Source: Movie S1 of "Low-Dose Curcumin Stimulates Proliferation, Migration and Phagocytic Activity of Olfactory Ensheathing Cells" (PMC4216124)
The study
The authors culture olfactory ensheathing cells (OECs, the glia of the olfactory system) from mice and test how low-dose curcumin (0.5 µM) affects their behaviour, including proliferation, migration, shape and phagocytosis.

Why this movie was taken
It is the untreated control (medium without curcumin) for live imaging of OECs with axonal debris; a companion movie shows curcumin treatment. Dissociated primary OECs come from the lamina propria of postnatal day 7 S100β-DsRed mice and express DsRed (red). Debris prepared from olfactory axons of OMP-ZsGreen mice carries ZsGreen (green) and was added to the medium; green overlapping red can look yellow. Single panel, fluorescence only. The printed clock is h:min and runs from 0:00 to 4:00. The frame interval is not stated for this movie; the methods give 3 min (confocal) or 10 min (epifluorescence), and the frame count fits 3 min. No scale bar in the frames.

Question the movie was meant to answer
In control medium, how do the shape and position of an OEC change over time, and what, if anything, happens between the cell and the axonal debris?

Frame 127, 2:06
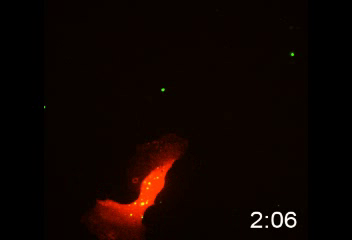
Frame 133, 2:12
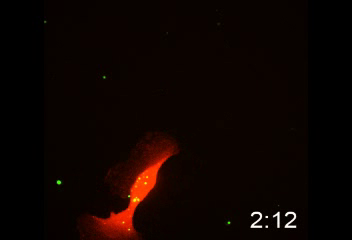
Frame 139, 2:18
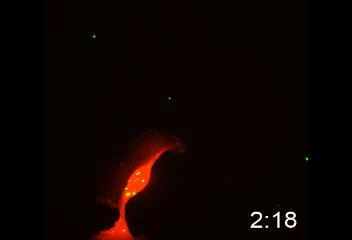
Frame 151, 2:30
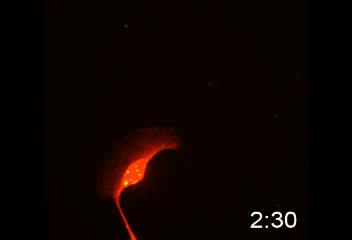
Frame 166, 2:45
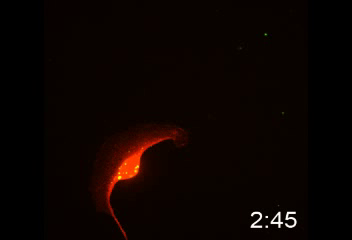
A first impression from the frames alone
The OEC splits into two domains that move apart, with a tether that lasts the rest of the movie. Seen: from about 2:06 a narrow neck forms between the DsRed-rich body and the old crescent. By 2:18 the crescent's visible part is moving away from the body while the new lamella advances the other way. By 2:30 only a thin, straight strand links them, and it is still intact at 4:00. A passive tail should be reeled in or should snap back; this one does neither. Inference: the crescent may be a self-propelled, probably anucleate lamellar domain that keeps its own protrusion and adhesion. This could be a step toward cytofission, or a way for a glial cell to become long and bipolar. A hidden second cell, or pulling by a cell outside the field, is also possible.

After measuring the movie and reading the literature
Glial cell drawn out between two crawling fronts
In one olfactory glial cell, the old crawling front moves off in one direction while a new front grows the other way, leaving a thin strand that stays unbroken on view for 90 minutes; the paper's own figure labels this cell as curcumin-treated, not as the untreated control.

Three things that would settle the mechanism cannot be tested here: there is no nuclear label, the field is too small, and the strand is never cut. What follows is one event in one cell.

The event is real. The cell begins as a crescent with one bright body. At about 1:27 a new lamella appears on the opposite side. From 1:42 to 2:00 the old crescent's rear edge moves down at every column and threshold tested, and its front moves down by at least 9 pixels in 57 of 60, while the body's height changes by less than 3 pixels. A debris punctum moves with the crescent, the new lamella advances the other way, and static debris shows no matching drift. So while on view the crescent is advancing; it is not a stationary tail.

The neck thins from 25 to 4 pixels between 2:06 and 2:30. A strand is found in 31 of 31 images to 4:00, although a fixed threshold loses it in places after 2:54. Small lamellae and swellings on it suggest a living process.

Three results limit the reader's account. The body moves up only after 2:18, when the crescent is leaving the field, so body and crescent are never seen moving apart under their own power together. The crescent is unseen after 2:21. And in the one companion movie a lamella draws away on a similar neck but its body does not go the other way, and the lobe is pulled back by 3:51. That shows separation can reverse and makes cytofission less likely. A temporary two-front, bipolar cell is the simplest account, at about 65%. An unseen neighbour holding the crescent is not excluded.

The movie is captioned control, but Figure 5H shows the same cell at the same clock times as curcumin-treated, and Figure 5G shows the companion cell as control. The text fits the figure, so the movie files were probably swapped. This cell should not be cited as a control without asking the authors, and with one cell per treatment nothing can be said about curcumin.

Figure 5H shows the strand at 3:15 without comment. The nearest paper I opened has OECs turning a tail into a front after the first front collapses. What remains as new is that here the old front still advances as the new one forms, and that a strand lasts: a modest new case of known behaviour.

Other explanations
1. Autonomous lamella on the way to cytofission (about 8%). For: active front, very thin neck. Against: 0 breaks in 31 of 31 images over 90 min, and the companion lobe is withdrawn.
2. Crescent only adheres and the body moves. Excluded for 1:42-2:00, less surely to 2:18 because the left horn also retracts. After 2:30 it is fully possible: the only movement on view is the body's 26 px. About 10% as the main cause.
3. A cell outside the field pulls or holds the crescent (about 12%). Not testable. Against: a broad advancing lamella is seen up to the frame edge with no other red cell. For: about 5% of cells in these cultures lack DsRed.
4. Hidden second or binucleate cell (about 4%). Against: one thick region at all times; saturation hides nuclei.
5. Drift, splice or compression (about 1%), excluded by static spots and frame differences.
Treatment effect: cannot tell. n = 1 cell per treatment, and the labels conflict.

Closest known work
Nearest: PMC5498622 (passages read), cultured OECs with a leading front and trailing process. When the front is collapsed by a local inhibitor, the tail of 91.7% of 12 type 1 astrocyte-like OECs becomes a new front. Same: a new front at the other pole of an OEC. What is left as new: here the old front still advances while the new one forms, and a strand persists, in 1 cell.
PMC4216124 (source, opened): shows the same cell; not described as such.
PMC10150694 (passages read): neutrophils with two competing fronts stretch until one retracts; confined leukocytes, and no lasting strand in the passages read.
PMC7265309 (passages read): dendritic cells rupture between competing protrusions after drug or Lfc loss; here the strand does not break.
PMC2645504 (passages read): model and Dictyostelium background for cytofission by multiple leading edges.

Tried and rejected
Finding a fixed anchor by extrapolating the strand: fitted lines from different times share no pivot beyond the field (inference). 
Micrometre scale from the 35 µm bar in Figure 5: figure and movie differ in aspect ratio, so pixels are kept. 
Topmost-pixel measure of the new lamella: spoiled by debris; largest-object measure used instead, whose 45-level threshold in turn loses the dim strand. 
My first report called the companion event a repeat; the body track there does not show opposite motion, so it is now partial. 
Literature searches found no OEC report of this event, but cover only open titles and abstracts.

